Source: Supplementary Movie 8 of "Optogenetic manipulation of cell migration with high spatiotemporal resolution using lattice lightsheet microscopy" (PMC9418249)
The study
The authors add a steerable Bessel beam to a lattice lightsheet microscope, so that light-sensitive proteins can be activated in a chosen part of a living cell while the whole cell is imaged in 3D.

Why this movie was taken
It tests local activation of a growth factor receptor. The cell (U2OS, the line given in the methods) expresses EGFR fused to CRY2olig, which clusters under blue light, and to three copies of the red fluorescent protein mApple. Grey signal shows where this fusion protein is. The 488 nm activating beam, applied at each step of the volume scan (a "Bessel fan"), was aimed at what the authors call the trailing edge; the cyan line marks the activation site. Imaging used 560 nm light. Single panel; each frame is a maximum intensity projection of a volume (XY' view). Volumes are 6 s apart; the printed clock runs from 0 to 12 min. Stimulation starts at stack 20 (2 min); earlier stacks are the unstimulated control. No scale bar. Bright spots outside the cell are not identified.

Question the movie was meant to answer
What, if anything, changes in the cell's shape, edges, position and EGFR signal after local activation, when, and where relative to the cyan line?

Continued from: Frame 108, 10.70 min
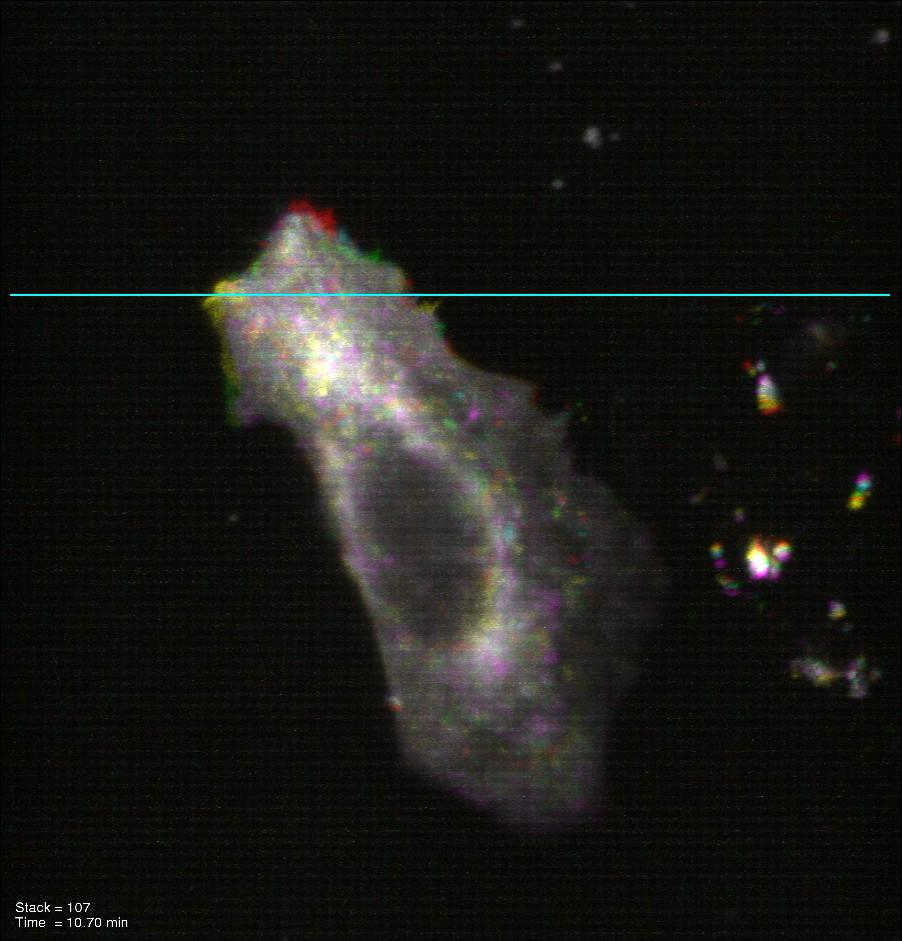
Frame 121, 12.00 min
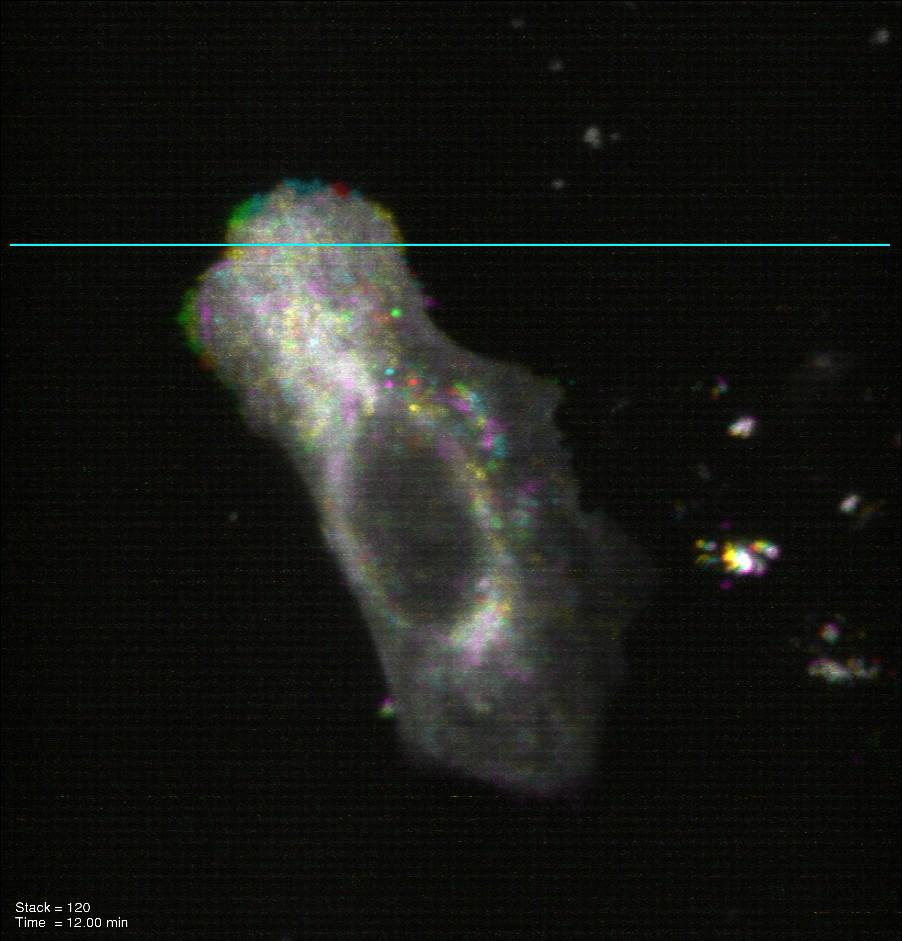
The cell now begins to translocate, not just repolarise: the opposite end keeps drawing in and the nucleus shifts toward the arm, so the presumed rear is acting as a front. At that front, the pointed tip becomes a broad, rounded lobe. Rounding is already visible at 11.1 min, just after the activation line moves outward. The tip's reach steps forward by 11.2 min and then holds, while the lobe keeps broadening to 12.0 min, some 10 min in real time with the line fixed, fitting local actin growth.

The sharp corner on the smooth side gives way to a second lobe, which bulges from about 11.4 min on the nuclear side of the new line. Signalling may outlast illumination there, since CRY2olig clusters disassemble more slowly than faster CRY2 variants (PMC5482817), or may spread. The ruffled margin smooths without drawing back and fills out near the nucleus, while the side lamella's upper corner shifts forward with the cell.

From about 11.1 min several bright EGFR puncta form a chain on the nucleus's shoulder toward the side lamella, visible within single volumes, suggesting endosome traffic, not clustering along the line. Place and order support light-driven protrusion, but one cell with a two-minute baseline, set against an hour of response, cannot prove it.

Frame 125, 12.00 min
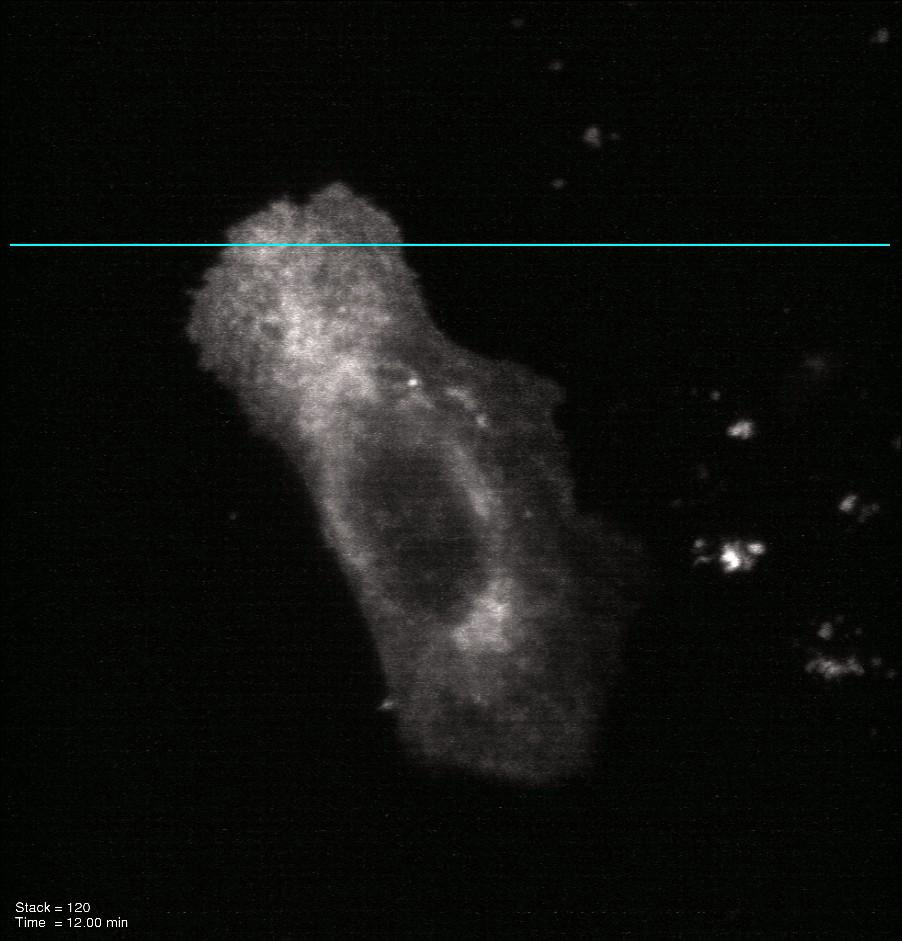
The cell gains no further recorded time here: the clock stays at 12.00 min while the overlay drops older volumes, leaving the latest one alone. That volume supports regional protrusion. The former arm remains a broad front with a finely serrated margin, two blunt lobes and a small notch at its tip. The overlaid volumes were about a minute apart, so the broad tip and the lobe on the smooth side have lasted several minutes, as expected for a sustained lamella, although the second lobe now projects slightly less than shortly before. Smaller edge bulges drop out as their volumes are removed, so fine protrusion and ruffling shift from site to site within minutes.

One especially bright EGFR punctum lies near the nucleus toward the front, with a short chain beside it. The brightest scattered spots of the overlay were probably that single carrier at successive times, but the chain is real, so several carriers do sit behind the front. Haze still fills the front, brightest between line and nucleus rather than along the line, leaving light-driven signalling plausible but unproven.

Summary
EGFR normally pairs when EGF binds, signalling through PI3K and Rac to actin. Here CRY2olig should let blue light cluster the receptor instead. Before stimulation (0–2 min) the U2OS cell only reworked its margins, including a transient ruffle on the side lamella. For four minutes with the line at the arm's base, it made no large directed response. After 6.0 min volumes are about 1 min apart, as the study's long recording of this cell (Supplementary Movie 9) shows, so the printed 6–12 min is really about an hour. Once the line moved onto the arm (6.1 min), EGFR signal there rose within minutes. The arm then ruffled (printed 6.8–7.7 min, 8–17 min after the move), broadened into a lamella (8.0–8.6 min, 20–26 min) and spread sideways and forward (9.6–12.0 min, 36–60 min). The side lamella shrank progressively from about 6.4 min, the opposite end retreated from about 10.0–10.3 min, and the nucleus shifted sideways, then toward the arm. The outline kept nearly the same area while its centre moved by about a fifth of the cell's starting length. The cell thus repolarised and began to translocate, its presumed rear acting as a front. EGFR haze in that front doubled by 8.8 min, then levelled, without visible clustering along the line. Local Rac-driven actin growth is a probable explanation; neither Rac nor actin was imaged.

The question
The movie answers partly. It clearly shows what changed: the arm crossed by the line became a broad front, while the side lamella and opposite end drew in (compare 4.80, 7.70, 10.70 and 12.00 min). Growth was regional, extending well to the nuclear side of the line. EGFR signal doubled in the front, more than halved in the side lamella and hardly changed at the opposite end. A maximum projection cannot say whether this is receptor redistribution, folded membrane or traffic. Cause remains unproven: the arm took several minutes to ruffle and the whole response about an hour, the line was moved outward along the advancing arm, and apparent acquisition pauses at the last two moves hid some growth. The long recording dates activation from printed 6.0 min, so the earlier lack of response may not be a fair test of the first site. One cell with a two-minute baseline cannot exclude spontaneous repolarisation or an effect of blue light itself.

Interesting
1. The side lamella also lay under the early line, yet withdrew as the arm grew. Fronts may compete for Rac, membrane or tension. Sure of the pattern, unsure of the cause and of the light dose it received. Test: activate each region alone for an hour while imaging a Rac biosensor and membrane tension.

2. The nucleus changed from a broad oval, about 1.3 times as long as wide (0 min), to one about 1.8 times as long (10.70 min), rotated by about 30 degrees to lie along the arm's axis. Actin cables or microtubules may be aligning it with the new polarity; in migrating fibroblasts, actin cables linked through the LINC complex position the nucleus (PMC8043254). Fairly sure of the shape, though projection could mislead. Test: measure the nucleus in 3D with a DNA label, and disrupt LINC complexes or myosin II.

3. EGFR signal grew between nucleus and front, while a bright pool persisted at the nucleus's opposite end (10.70, 12.00 min). Recycling endosomes may supply the new front before the Golgi reorients. Low confidence, because membrane folds contribute. Test: co-image Rab11, a Golgi marker and a membrane or volume marker, with a clustering-dead CRY2 control.

